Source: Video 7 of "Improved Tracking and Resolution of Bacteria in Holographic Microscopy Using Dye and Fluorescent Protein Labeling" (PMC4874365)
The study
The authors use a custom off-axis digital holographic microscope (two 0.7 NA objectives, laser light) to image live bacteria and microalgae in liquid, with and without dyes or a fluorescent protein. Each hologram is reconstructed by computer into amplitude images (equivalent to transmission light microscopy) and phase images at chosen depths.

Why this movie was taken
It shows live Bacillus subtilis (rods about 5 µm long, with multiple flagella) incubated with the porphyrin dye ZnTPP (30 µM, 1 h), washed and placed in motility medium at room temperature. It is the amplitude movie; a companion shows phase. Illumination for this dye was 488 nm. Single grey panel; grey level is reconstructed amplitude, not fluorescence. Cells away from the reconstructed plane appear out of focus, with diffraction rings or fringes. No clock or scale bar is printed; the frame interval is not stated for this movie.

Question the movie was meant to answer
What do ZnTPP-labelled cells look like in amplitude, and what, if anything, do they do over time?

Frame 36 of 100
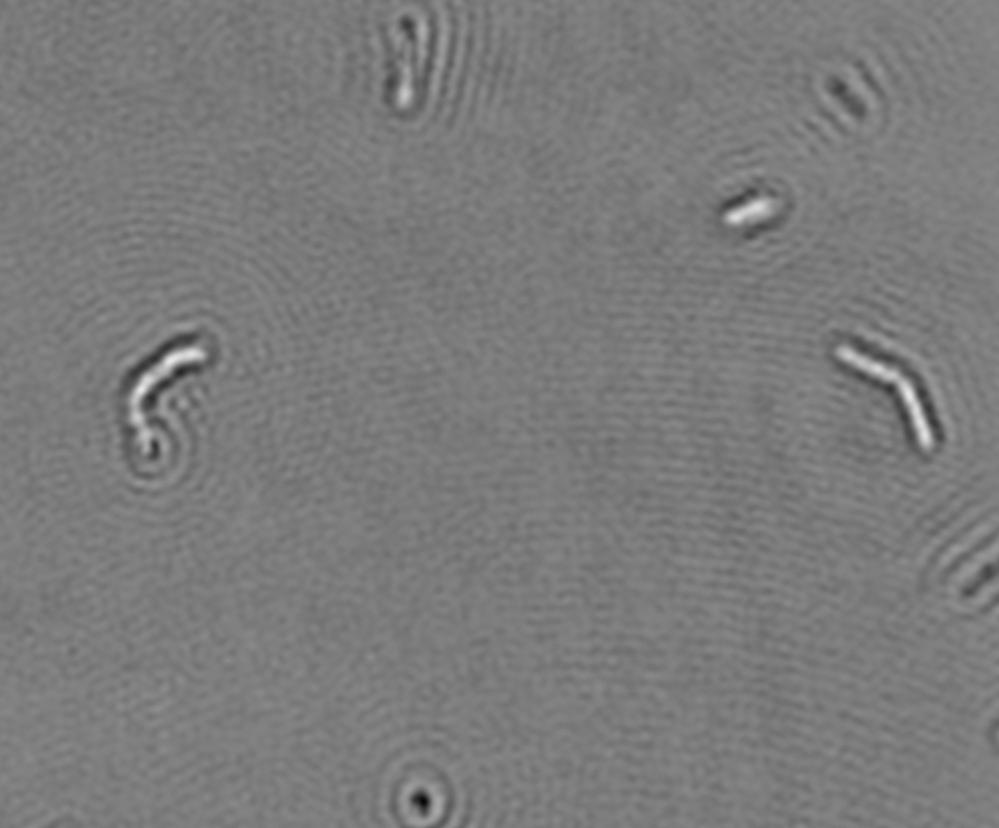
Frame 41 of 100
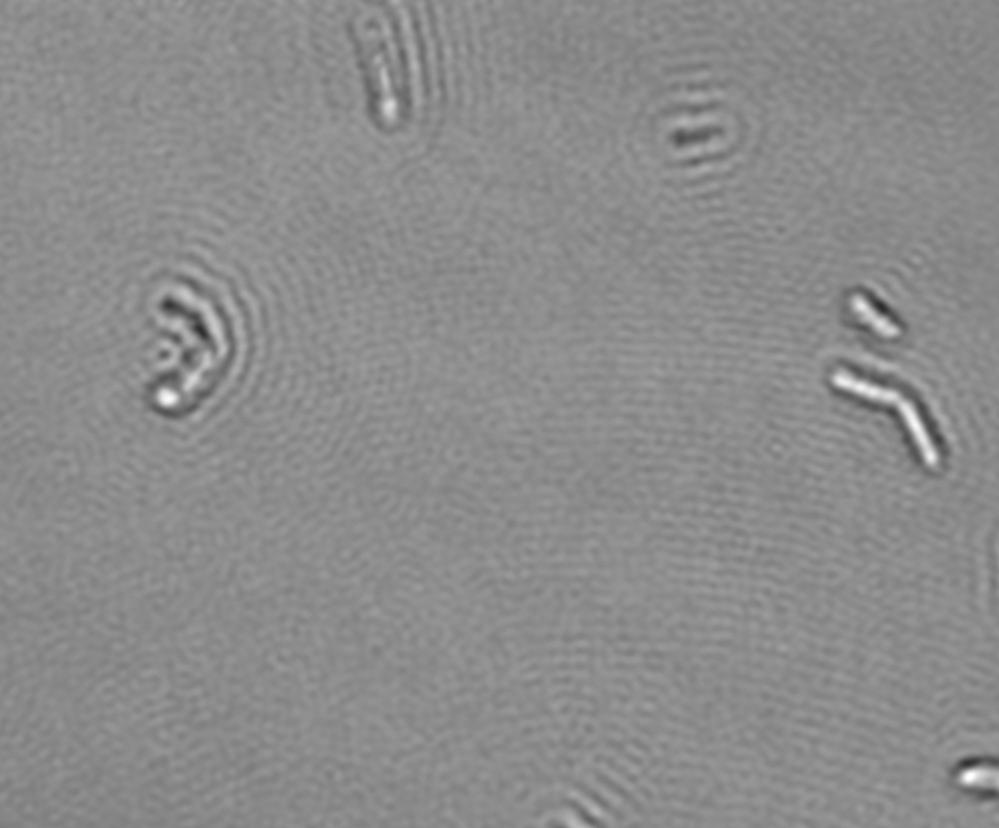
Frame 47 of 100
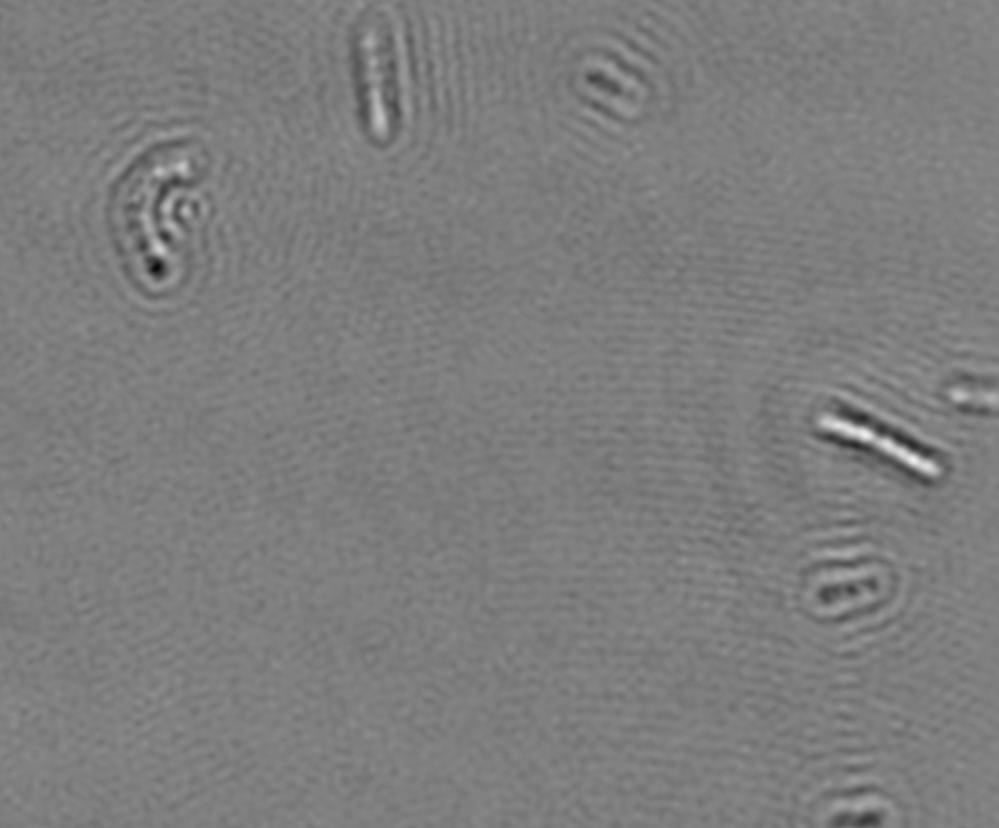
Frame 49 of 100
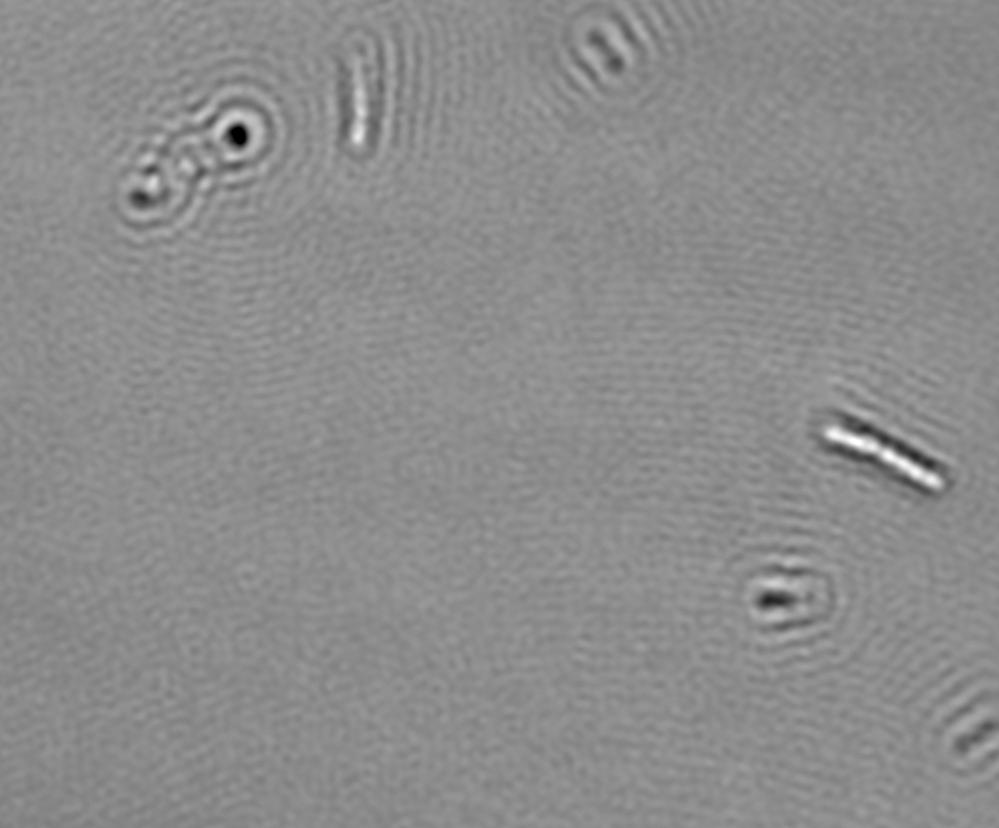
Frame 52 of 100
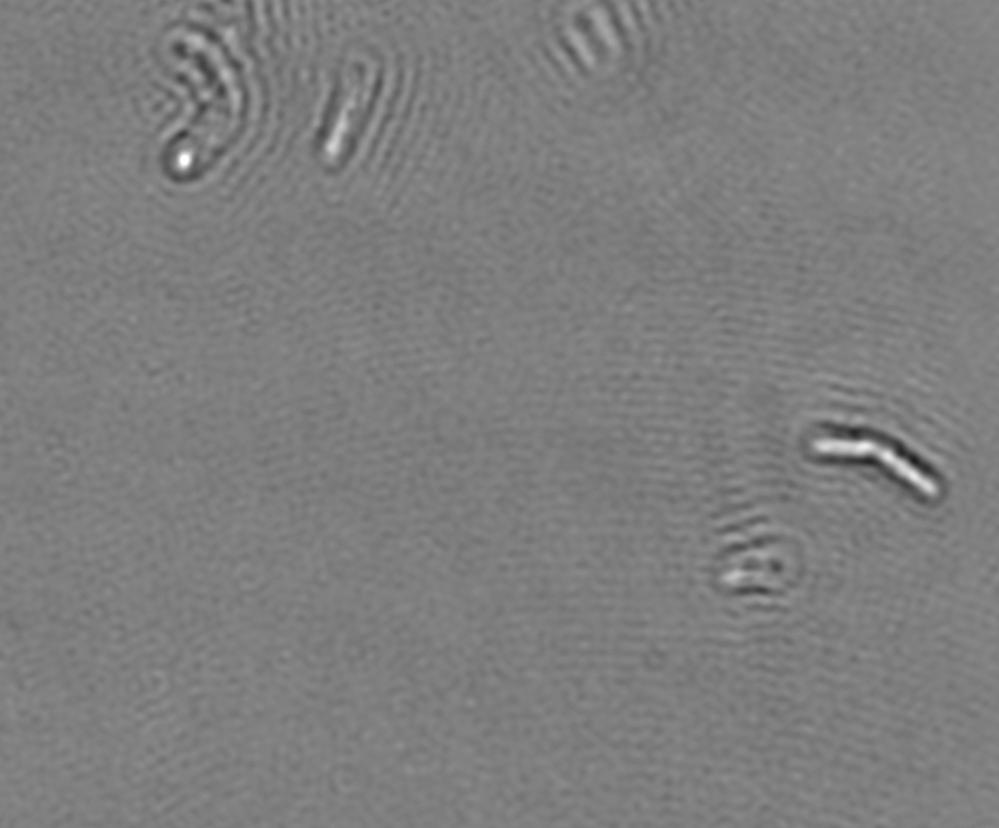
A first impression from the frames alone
A swimmer parks near-upright for about twenty frames, then swims off again. Frames: a defocused rod swims in during frames 36 to 47 and slows as it turns toward the edge. From about frame 54 to 77 it stays almost in place as a tilted or end-on ringed image, while other rods swim past. It elongates and moves off again by frames 80 to 83. The notes call this turning in place or possible tethering and do not join the run, park and departure. Inference: its pole may have been reversibly held, or its flagella may have pressed it against a wall. A reversible motor stop is also possible. It is longer than a simple tumble pause seen elsewhere in this movie.

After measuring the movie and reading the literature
A swimming bacterium idles briefly, then swims on
One dye-treated Bacillus cell swims in, almost stops and slowly turns in place for 22 separate images (perhaps three seconds), then swims away; why it stopped, and whether a wall held it, cannot be told from the movie.

The tests that would explain this pause could not be run: no holograms for refocusing, no visible flagella, no usable unlabelled control, and the target lies outside the phase movie. What follows separates the motion, which is seen, from its cause, which is not.

A defocused rod enters at the upper right, swims left, slows, idles near the top edge, then swims off. It moves mostly 30-46 px per distinct image over frames 36-46, 1-20 px (mostly 4-15) over frames 49-78, and 35-53 px from frame 80 (images). One linker track spans run, pause and departure. A rod crosses at frames 68-70, where a swap is unlikely but not excluded. After frame 86 identity is lost.

Twenty-seven frames repeat the one before, so frames 49-78 hold 22 images. At about 7 frames/s, inferred from the paper's Vibrio rate, that is about 3 s.

The cell is usually tilted, not end-on. Its stronger spot moves from (557,26) to (592,50) over frames 58-66, then stays within a few pixels over 71-77. One fixed pole throughout is not supported; a late hold is possible. The body turns clockwise by roughly 150 degrees. Its net drift, about 2 px per image, is below the hinged rod's 5-6 px at frames 23-45. This counts against a freely idling cell, unless flow differs with depth. Its net shift also exceeds my simple diffusion estimate. Core intensity varied, so constant height is not shown.

The count is two image-checked cells, both in one recording. In Video 8 a fairly flat rod slows for 20 images and leaves again, so uprightness is incidental. In Video 7, 4 other automatic tracks of 37 have fast and slow stretches but were not checked. The NanoOrange movie has only drifting cells; the unlabelled one is too crowded to judge.

A loose stop or tumble-like idle phase is my best reading (about 50%), with weak wall holding second (33%). The paper says only that motility was normal, and Figure 6 is static. Seconds-long lingering of peritrichous bacteria near walls is already documented, with 6.88 s on average for E. coli, and stops between runs are known in other species. What remains is a real but ordinary example, without a mechanism.

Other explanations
1. Transient weak holding or hovering at a wall: 33%. For: smaller net drift than the hinged rod, late steadiness of the dark spot at (580-585, 62-69) in frames 71-77, similar ring appearance through the pause. Against: the same spot moved from (557,26) to (592,50) over frames 58-66. Wall position unknown.
2. Firm single-pole or single-flagellum tether with motor rotation: 7%. Against: no fixed pivot over the whole pause, only a slow part turn. Aliasing at about 7 fps and a tether in only the later half are not excluded.
3. Steady swimming along the optical axis: 4%. Against: 20 images at run speed would be about 60 um of depth, while energy stays 22.6-29 and the rod is tilted. The core intensity in a small fixed disc did vary (-9 to +2.5), so constant height is not shown, only no large excursion.
4. Different cells before, during and after: 6%. Continuous images to frame 85; small doubt at the crossing, frames 68-70.
5. Light or dye slowing the cell is a possible cause under the main reading; untestable without a matched control.

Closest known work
Nearest: PMC12423643 (opened), 3D holography: E. coli dwell 6.88 +/- 7.81 s and S. enterica 3.84 +/- 3.67 s within 5 um of the lower surface, with many slow E. coli there. Same: peritrichous swimmers arrive, linger for seconds and leave. Differs: no B. subtilis; dwellers travel tens of um on average, whereas this cell moved about one body length.
PMC9069135 (opened): later B. subtilis holography with an automated tracker; runs, run-and-tumble, helical and circling tracks, and cells changing motility type. Same species and method; no seconds-long stop and restart in the passages read.
PMC8333305 (opened): C. difficile runs separated by short stops without reorientation, in a viscous medium; cites stop-and-coil and run-reverse-pause in other species.
PMC3909247 (opened): P. aeruginosa holography; lists run-and-stop as a known strategy.
PMC5491521 (not opened, abstract): reversible tethers in adhesion.
Left as new: only an example of a seconds-long stop and restart in two ZnTPP-treated B. subtilis cells.

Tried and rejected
Firm pole tether for the whole pause: no shared pivot. Large axial swimming: energy too constant, although core intensity varied. Frozen frames: 8 of the 29 steps in frames 49-78 are duplicates, but other cells move between distinct images. Phase-movie check of the target: outside Video 8's field. Automatic tracks in Video 8's noisy lower left are false and ignored. The hinged rod as drift reference is usable at frames 23-45 and 80-100 only; it broke into pieces at 47-78, so drift at the moment of the pause was not measured. An upright ring at frames 56-60 that then lies down and swims is only four images long and not counted. The target after frame 87 is not used. The large steps at 68-71 (16-19 px) coincide with the crossing rod and may be tracking error.

